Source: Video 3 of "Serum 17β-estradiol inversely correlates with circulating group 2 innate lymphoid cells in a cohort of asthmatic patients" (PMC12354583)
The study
The authors compare control (CTL) HL60 cells with cells in which plcg2 is knocked down (plcg2kd). They add the chemoattractant fMLP at different doses and film signalling responses, actin and migration.

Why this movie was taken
It is one of three calcium movies (10, 1 and 0.1 nM fMLP). By file number this is the 0.1 nM one; no label in the frames confirms the dose. Top row: CTL; bottom row: plcg2kd. Columns, left to right: green, red, transmitted light, merge. Green is Fluo-4, a calcium indicator loaded 30 min beforehand, brighter when calcium rises. Red is not explained for this movie; in a related movie of the set, red Alexa 594 dye was mixed with fMLP to show its arrival, so it is probably the same here. fMLP is added at the beginning. The printed clock runs from 0.000 to 1.000 min over 31 frames, about 2 s apart. Printed scale bars are 20 µm (the supplement says 50 µm); the two rows differ in magnification.

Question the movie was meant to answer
Does calcium change in each cell type after this dose of fMLP, and if so when, in which cells and for how long?

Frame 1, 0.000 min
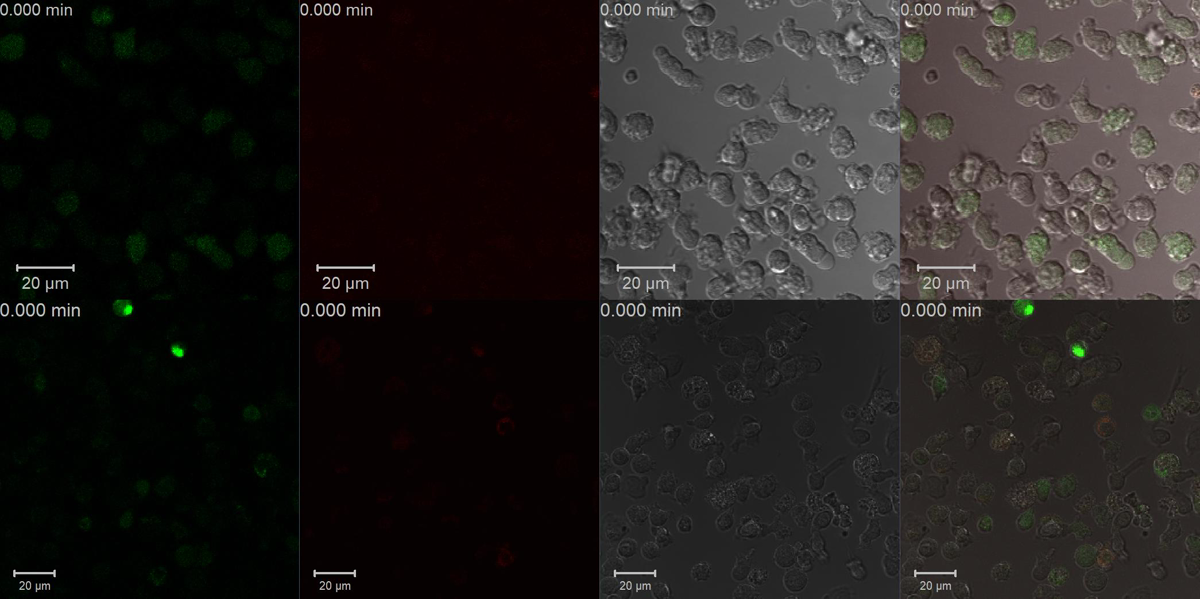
These neutrophil-like HL60 cells sense fMLP, a bacterial-type peptide, through the G-protein-coupled receptor FPR1. In neutrophils, Gi releases Gβγ, which activates phospholipase C, classically PLCβ2/3. The IP3 this makes opens calcium channels in the ER, and the emptied stores then trigger calcium entry across the plasma membrane. PLCγ2 is better known downstream of tyrosine kinases, so the knockdown tests how much this chemoattractant calcium signal depends on it. If the dose is 0.1 nM, few receptors will be occupied, and any response may be weak, delayed or confined to some cells.

Most cells in both populations appear to be at rest, with dim Fluo-4 that varies between cells, probably from uneven loading as much as from calcium. Control cells include rounded, ruffled and elongated forms, so some are already polarised before any visible calcium response. Many knockdown cells are round and granular, and a few carry long tails. Two knockdown cells are already intensely bright, probably because they are damaged or have trapped dye, so they should not be counted as responders. The presumed arrival dye shows no clear wave, and its faint signal within some knockdown cells could be uptake or autofluorescence. Fluo-4 is not ratiometric, so each cell is best compared with its own baseline.

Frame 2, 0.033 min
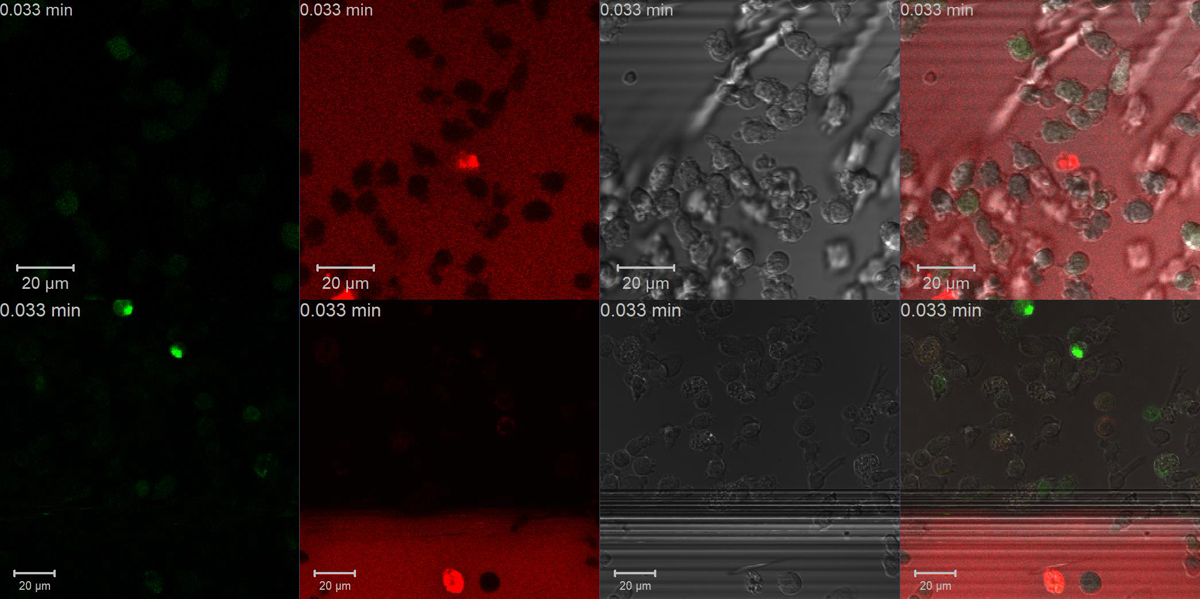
The stimulus has now reached the cells, but neither population shows a calcium rise yet. Arrival dye, presumably carrying fMLP, fills the medium around the control cells, and most exclude it as dark silhouettes, so their membranes are intact. A few dye-filled cells or fragments are probably leaky or dead and should not be scored. Many control cells have been swept aside or blurred by the flow, so their weaker Fluo-4 need not mean falling calcium, and matching each to its baseline is now difficult.

In the knockdown field, dye appears only below a sharp horizontal boundary, probably because it arrived partway through the line-by-line scan, so the upper cells were recorded before exposure. Their faint red signal therefore predates the dye, making autofluorescence likelier than uptake. Below the boundary, one cell excludes dye and another is filled.

Receptor binding may have begun, but IP3 production and store release typically take seconds, probably longer at low dose.

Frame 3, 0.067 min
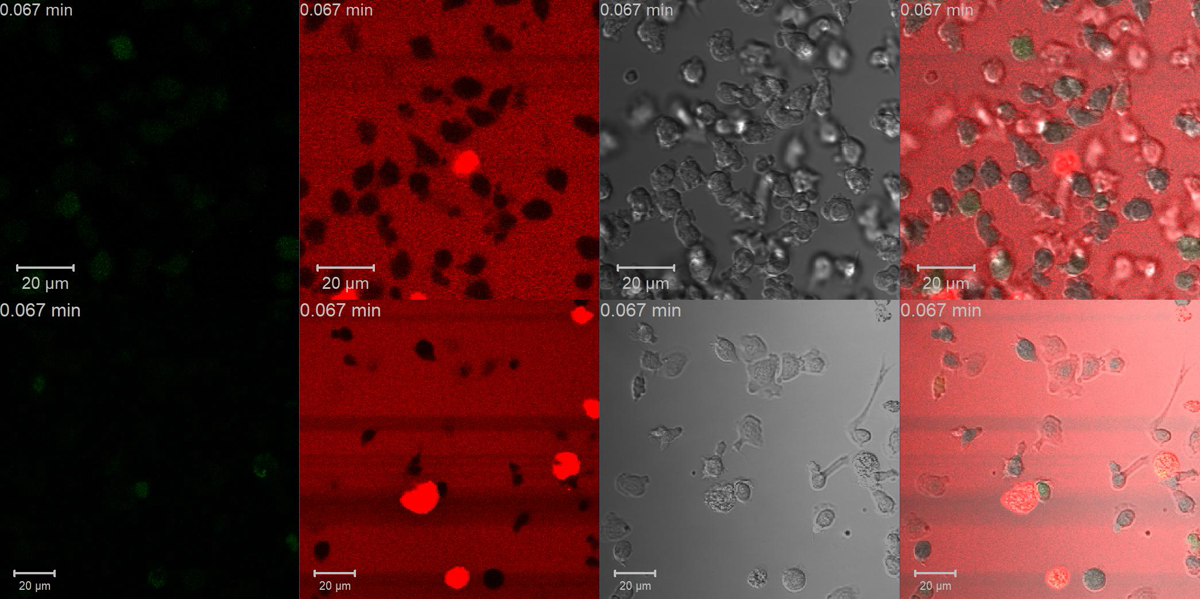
Neither population shows a calcium rise, although all cells in view have now been bathed in the dye, and presumably fMLP, for about 2 s or more. Knockdown cells that held their position keep a dim Fluo-4 signal, and control cells are no brighter than before. Receptor signalling is therefore either still below the threshold for visible store release or, at a low dose, too weak to trigger it.

The flow has thinned the knockdown population. Both intensely Fluo-4-bright cells and many round cells are gone, which suggests weak adhesion, while spread and long-tailed cells remain attached. Their shapes probably predate the stimulus. The loss of bright cells is washout, not falling calcium.

Remaining coarsely granular knockdown cells fill strongly with dye, so their membranes are probably leaky; I would no longer count such cells as resting. Compact cells still exclude dye. Flattened cells look less dark, probably because the optical section includes medium above them, not because they leak.

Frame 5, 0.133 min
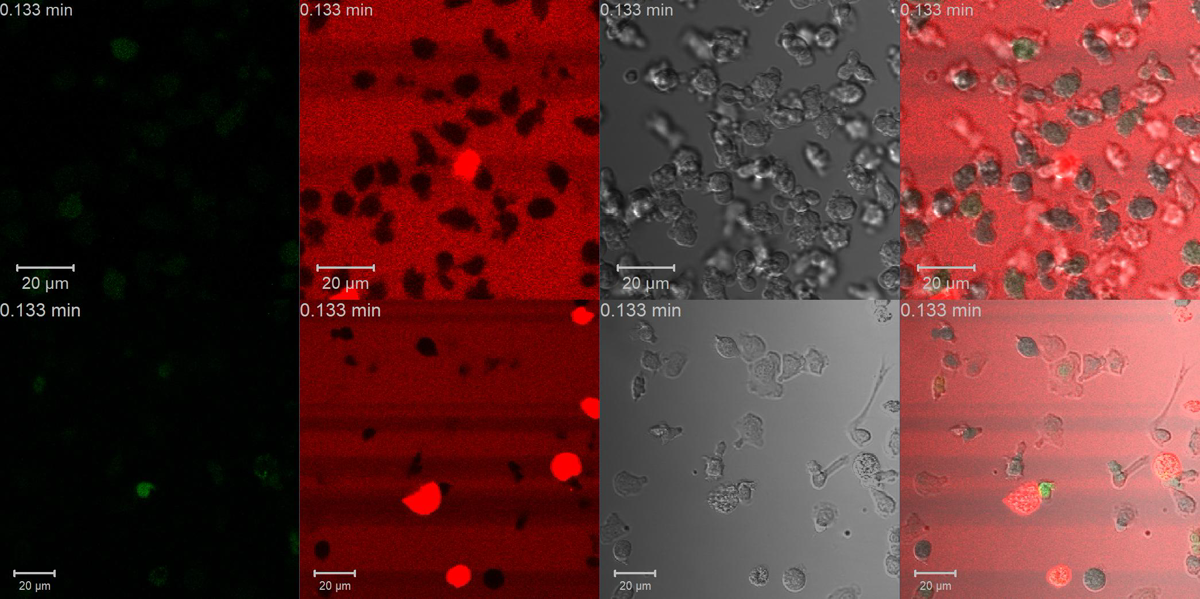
Calcium now rises in several knockdown cells almost together, within about 4 s of dye arrival, while most other cells stay at baseline. The strongest responder is a compact cell touching a large leaky, dye-filled cell. Its Fluo-4 jumps about threefold between 0.067 and 0.100 min and is still almost as high at 0.133 min, as its outline becomes irregular. Weaker rises start over the same seconds over the thick centre of a spread cell in the upper cluster, in the body of a tailed cell, and in a small cell pressed against a second leaky cell. All four stayed in place, and several neighbours in the same section do not brighten, so a focus change does not explain the rises.

The timing suits receptor-driven store release, which would mean that reduced PLCγ2 does not abolish the signal in every cell. ATP or other contents from damaged cells could contribute, since two of the responders touch leaky cells, but the spread cell lies tens of micrometres from either.

Control cells show no convincing rise, although many are still shifting in the flow. The response so far involves a minority of knockdown cells, as a low dose could produce.

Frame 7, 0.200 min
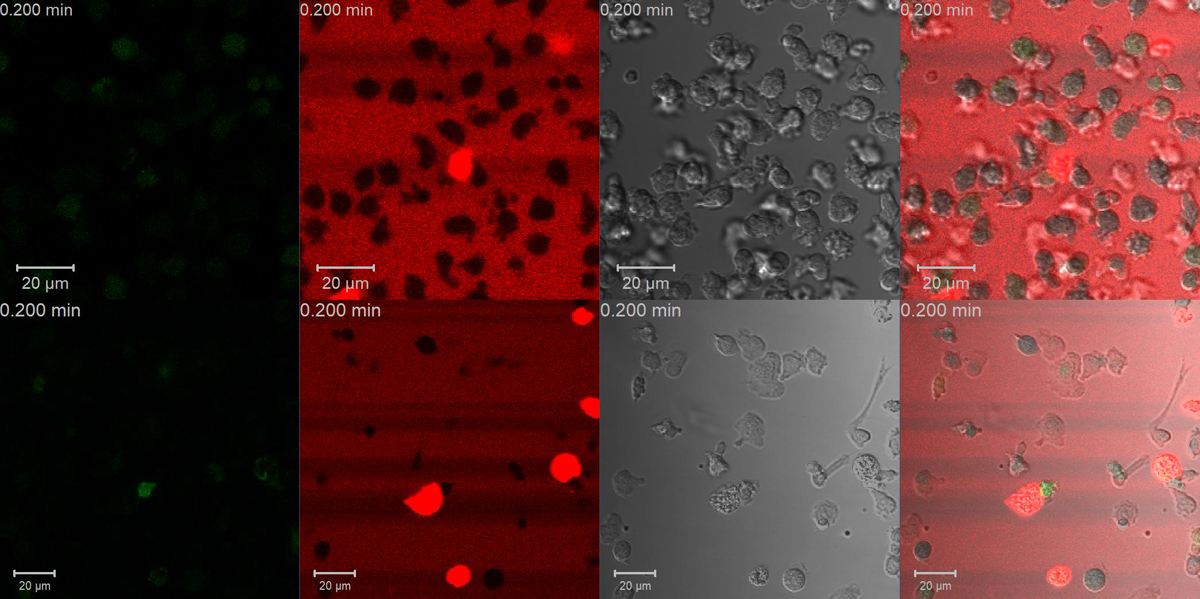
The early knockdown transients are passing their peaks, so calcium clearance is beginning to overtake release in these cells while most of the population stays at baseline. The strongest responder has lost about a fifth of its peak Fluo-4 by 0.200 min, perhaps as pumps begin to clear calcium. The spread cell in the upper cluster reaches its maximum at 0.167 min and the tailed cell at 0.167–0.200 min; the small cell against the second leaky cell is already falling. Their close timing makes a shared trigger, such as the arriving fMLP, more likely than unrelated spontaneous events, though flow itself could also act on all of them.

Another knockdown cell, near the second leaky cell, flattens from a compact body into a broad disc without any matching Fluo-4 rise, so spreading does not need a visible calcium transient here.

More control cells show weak Fluo-4, but several have just settled into the focal plane, sharpening in transmitted light and appearing as new dye-excluding silhouettes. They are therefore probably revealing their resting signal. Control cells that stayed in focus brighten little, so activation seems to remain below the threshold for visible calcium release in most of them.

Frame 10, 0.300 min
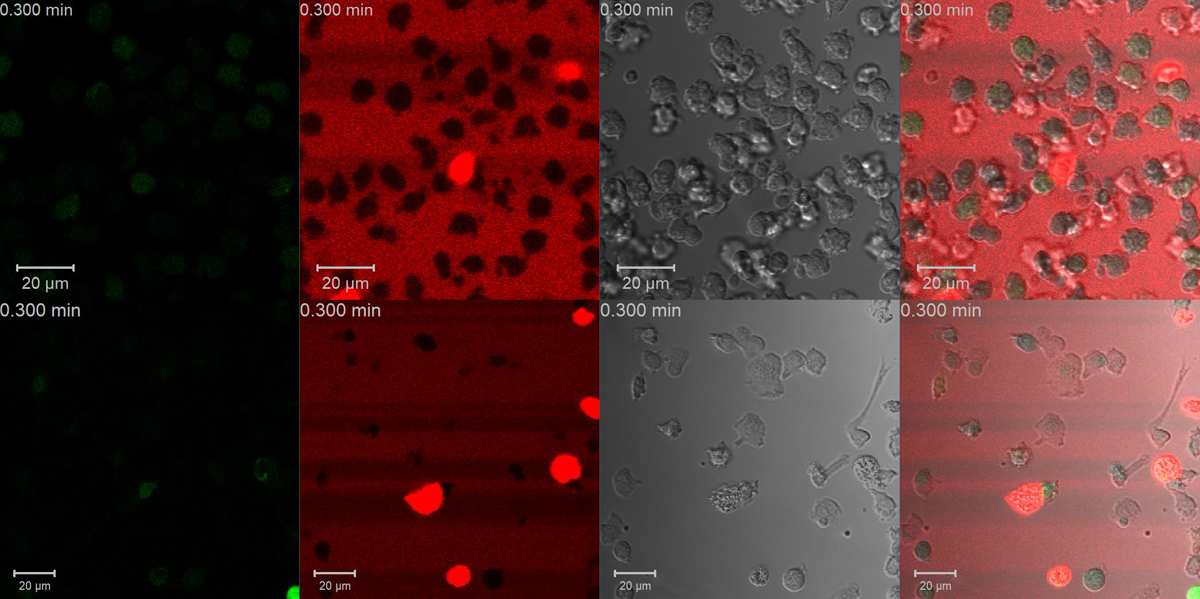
The early knockdown responders are recovering together. The strongest has lost about four-fifths of its rise by 0.300 min, about 12 s after it began, though it still looks above baseline, and the spread, tailed and small responders have faded nearly to baseline. The strongest cell stays in place, so this is probably a real calcium transient, with SERCA and plasma-membrane pumps outpacing release and little sustained entry; shape change may add some dilution. A slow downward drift of focus could exaggerate the fading of the thin spread cell, but the tailed cell excludes dye just as sharply while it dims. A round, dye-excluding cell near the lower edge doubles its faint Fluo-4 at 0.267–0.300 min, a weak later candidate.

A very bright knockdown cell emerges at the lower edge from 0.267 min. It probably drifted in already bright, so it should not be scored.

Several control cells look modestly brighter, notably one beside the dye-filled cell, but that cell also rounds and sharpens as it appears, so settling into focus remains likelier than calcium release. One elongated control cell glows briefly along one edge, too weakly and too close to settling cells to score. Control cells that can be followed keep steady Fluo-4, and no synchronous control response is visible about 16 s after dye arrival.

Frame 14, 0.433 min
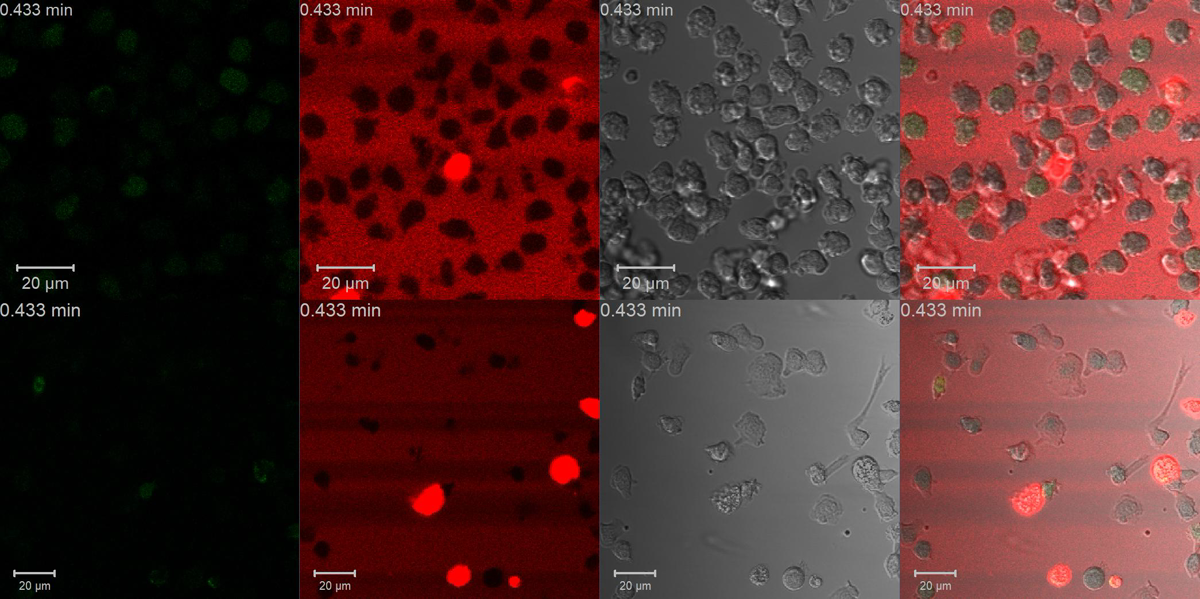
The early knockdown transients are over. The strongest responder is back at its pre-dye level by 0.367 min, about 16 s after its rise began, and the spread, tailed and small responders are also near baseline, so none of them sustains calcium entry strongly enough to see.

A different cell, small, elongated and well away from the large leaky ones, now brightens. It had kept a steady weak glow since before dye arrival, dropped sharply at 0.367–0.400 min, and at 0.433 min is about twice its earlier level. The whole knockdown field lost its silhouettes and regained them at the same moments, indicating a focus shift, so much of this drop and recovery could be optical. A late calcium rise remains possible, as does damage, because the cell does not clearly exclude dye.

The rim-like glow in a granular, dye-filled cell should not be scored. The very bright cell at the lower edge has left, another non-signalling loss.

Several control cells become modestly brighter as more settle into sharp focus. A weak, gradual calcium rise remains possible, but no synchronous burst appears.

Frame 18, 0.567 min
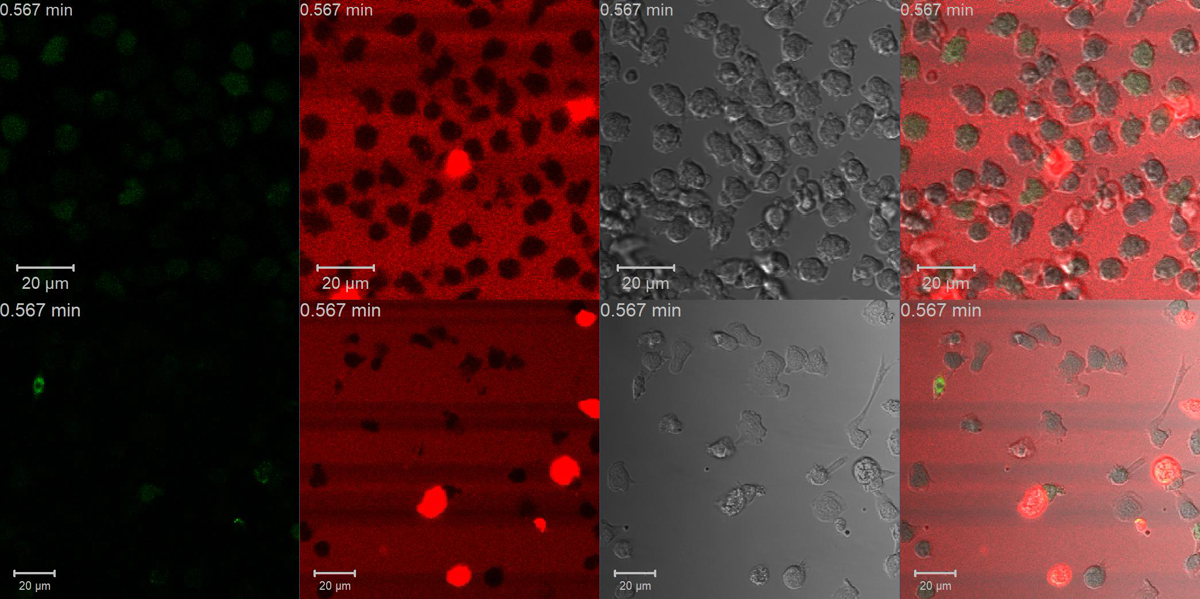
The small elongated knockdown cell now shines steadily, at about four times its earlier Fluo-4, while its neighbours stay near baseline, but this is an uncertain calcium response. Its signal climbs from 0.433 to 0.500 min and then levels off, exactly as the focal plane moves and the surrounding cells exclude dye more sharply than at any earlier time. The section probably now cuts through the bright body around a darker centre, possibly the nucleus or a vacuole. Most neighbours gain much less Fluo-4 in the same shift, so a real rise kept up by continued release or store-operated entry may be added to the optical change. From 0.467 min a small dark silhouette also appears there, making gross leakage less likely, though mild membrane damage remains possible. A dye-filled fragment with some Fluo-4 drifts in and should not be scored.

Control cells still show no burst about 32 s after dye arrival. Several change outline and extend small protrusions with little change in Fluo-4. The spread knockdown cell in the upper cluster pulls in its edge well after its own early transient ended. In neutrophils, shape change can need less fMLP than a calcium flux, but these cells may simply be settling or already active.

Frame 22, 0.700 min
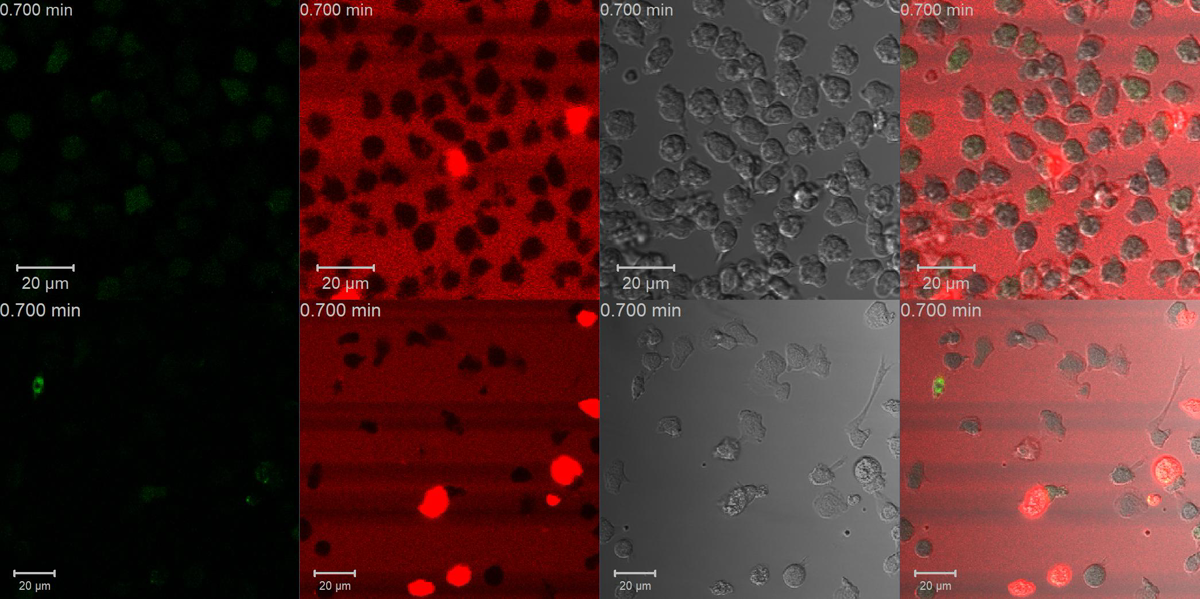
No new calcium burst appears in either population about 40 s after dye arrival, and the early knockdown responders remain at baseline. The small elongated knockdown cell stays bright around its darker centre without decline, now about 16 s after it came up with the focus shift, and its small silhouette still excludes dye. If calcium is truly raised, supply must keep matching the pumps, through store-operated entry or continuing release, or through a leak too small to admit the dye. A high dye load seen in better focus would look just as steady, so this cell is weak evidence for fMLP signalling.

Control cells keep a low, uneven Fluo-4 signal, with one central cell slightly brighter as its outline changes. Several knockdown cells also remodel their edges without brightening; the tailed cell beside a leaky one, whose early transient has long ended, shortens its thin protrusion as its body broadens. Shape change therefore proceeds without a concurrent visible calcium rise, though whether fMLP drives it is unclear. A dye-filled cell drifting in at the lower edge should not be scored.

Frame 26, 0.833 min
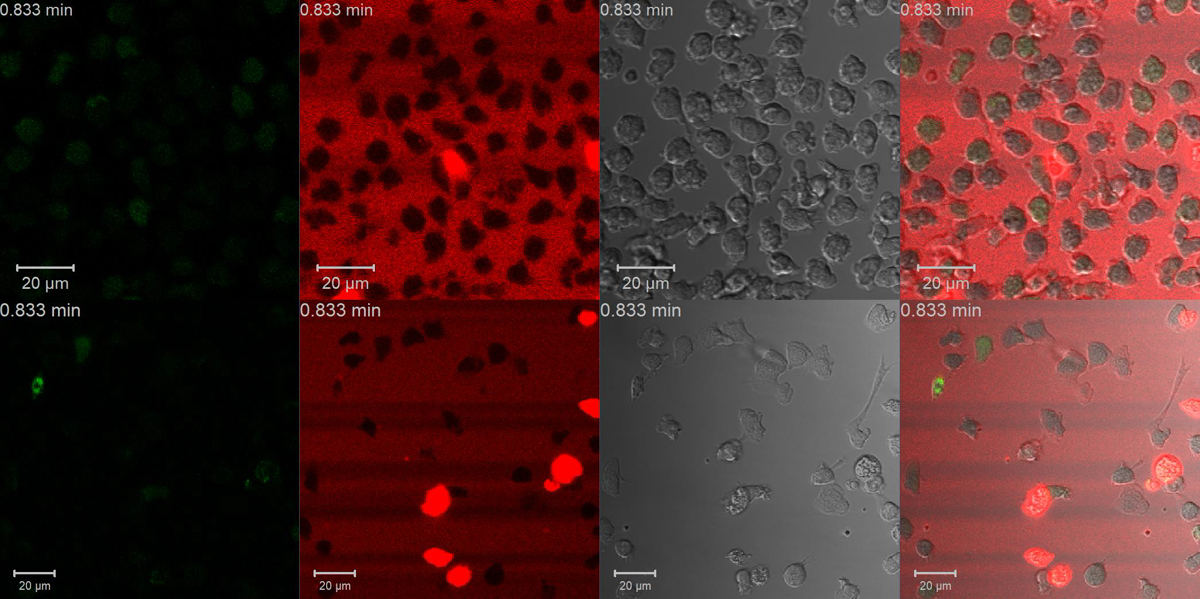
Another knockdown cell now raises its calcium, about 42–44 s after dye arrival, as a late event separate from the early group of responders. This elongated cell in the upper cluster is barely visible in Fluo-4 at 0.700 min, more than doubles between 0.733 and 0.767 min and is at its brightest by 0.833 min. It stays in place, excludes dye and broadens slightly, while adjacent cells in similar focus remain dim, so neither a focus shift nor gross leakage explains the rise well. Receptor input slowly reaching the store-release threshold would fit, as would a spontaneous transient or a local signal from a neighbour.

The small bright cell that came up with the earlier focus shift keeps its plateau, now for about 24 s. Red spots at its edge do not settle whether it leaks, because some red signal was present in this cell before the dye and the spots sharpened with the refocus.

Control cells remodel their outlines and shift among neighbours without a clear calcium burst. Knockdown rises therefore involve a minority of cells, one early group and now a single late cell, rather than the whole population.

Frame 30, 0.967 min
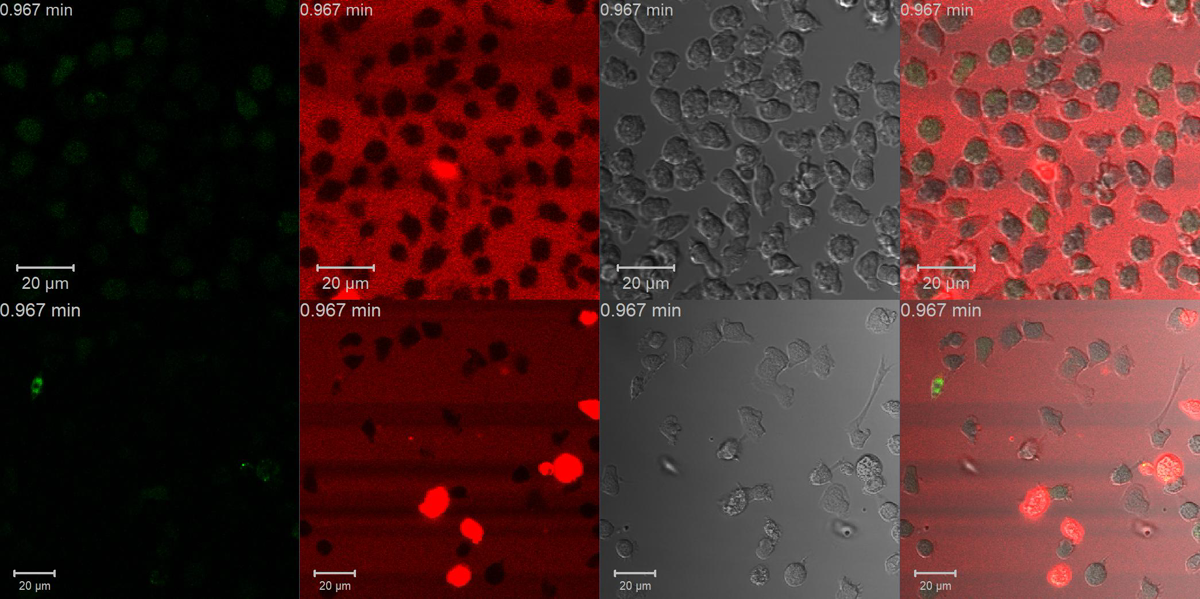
The late knockdown responder is now clearing its calcium. Its Fluo-4 stays moderately bright at 0.867 min, weakens by 0.900 min and is only a faint glow by 0.967 min, about 12–14 s after it emerged. The cell holds its place and its dye-excluding silhouette persists, so the fall looks like real recovery. Pumps are probably outpacing a brief store release with little sustained entry, as in the early responders. This cell lies far from the large leaky ones, which makes contents spilled from them a less likely trigger, but a spontaneous transient remains possible because almost no pre-stimulus baseline was recorded.

The small cell that brightened with the earlier focus shift does not recover, staying bright for about 32 s, so a slow leak or simply a heavy dye load seen in better focus remains a strong alternative to signalling. Fluo-4 specks on a dye-filled cell should not be scored.

Control cells keep reshaping without a clear rise about 56 s after dye arrival, so most apparently remain below the threshold for detectable release.

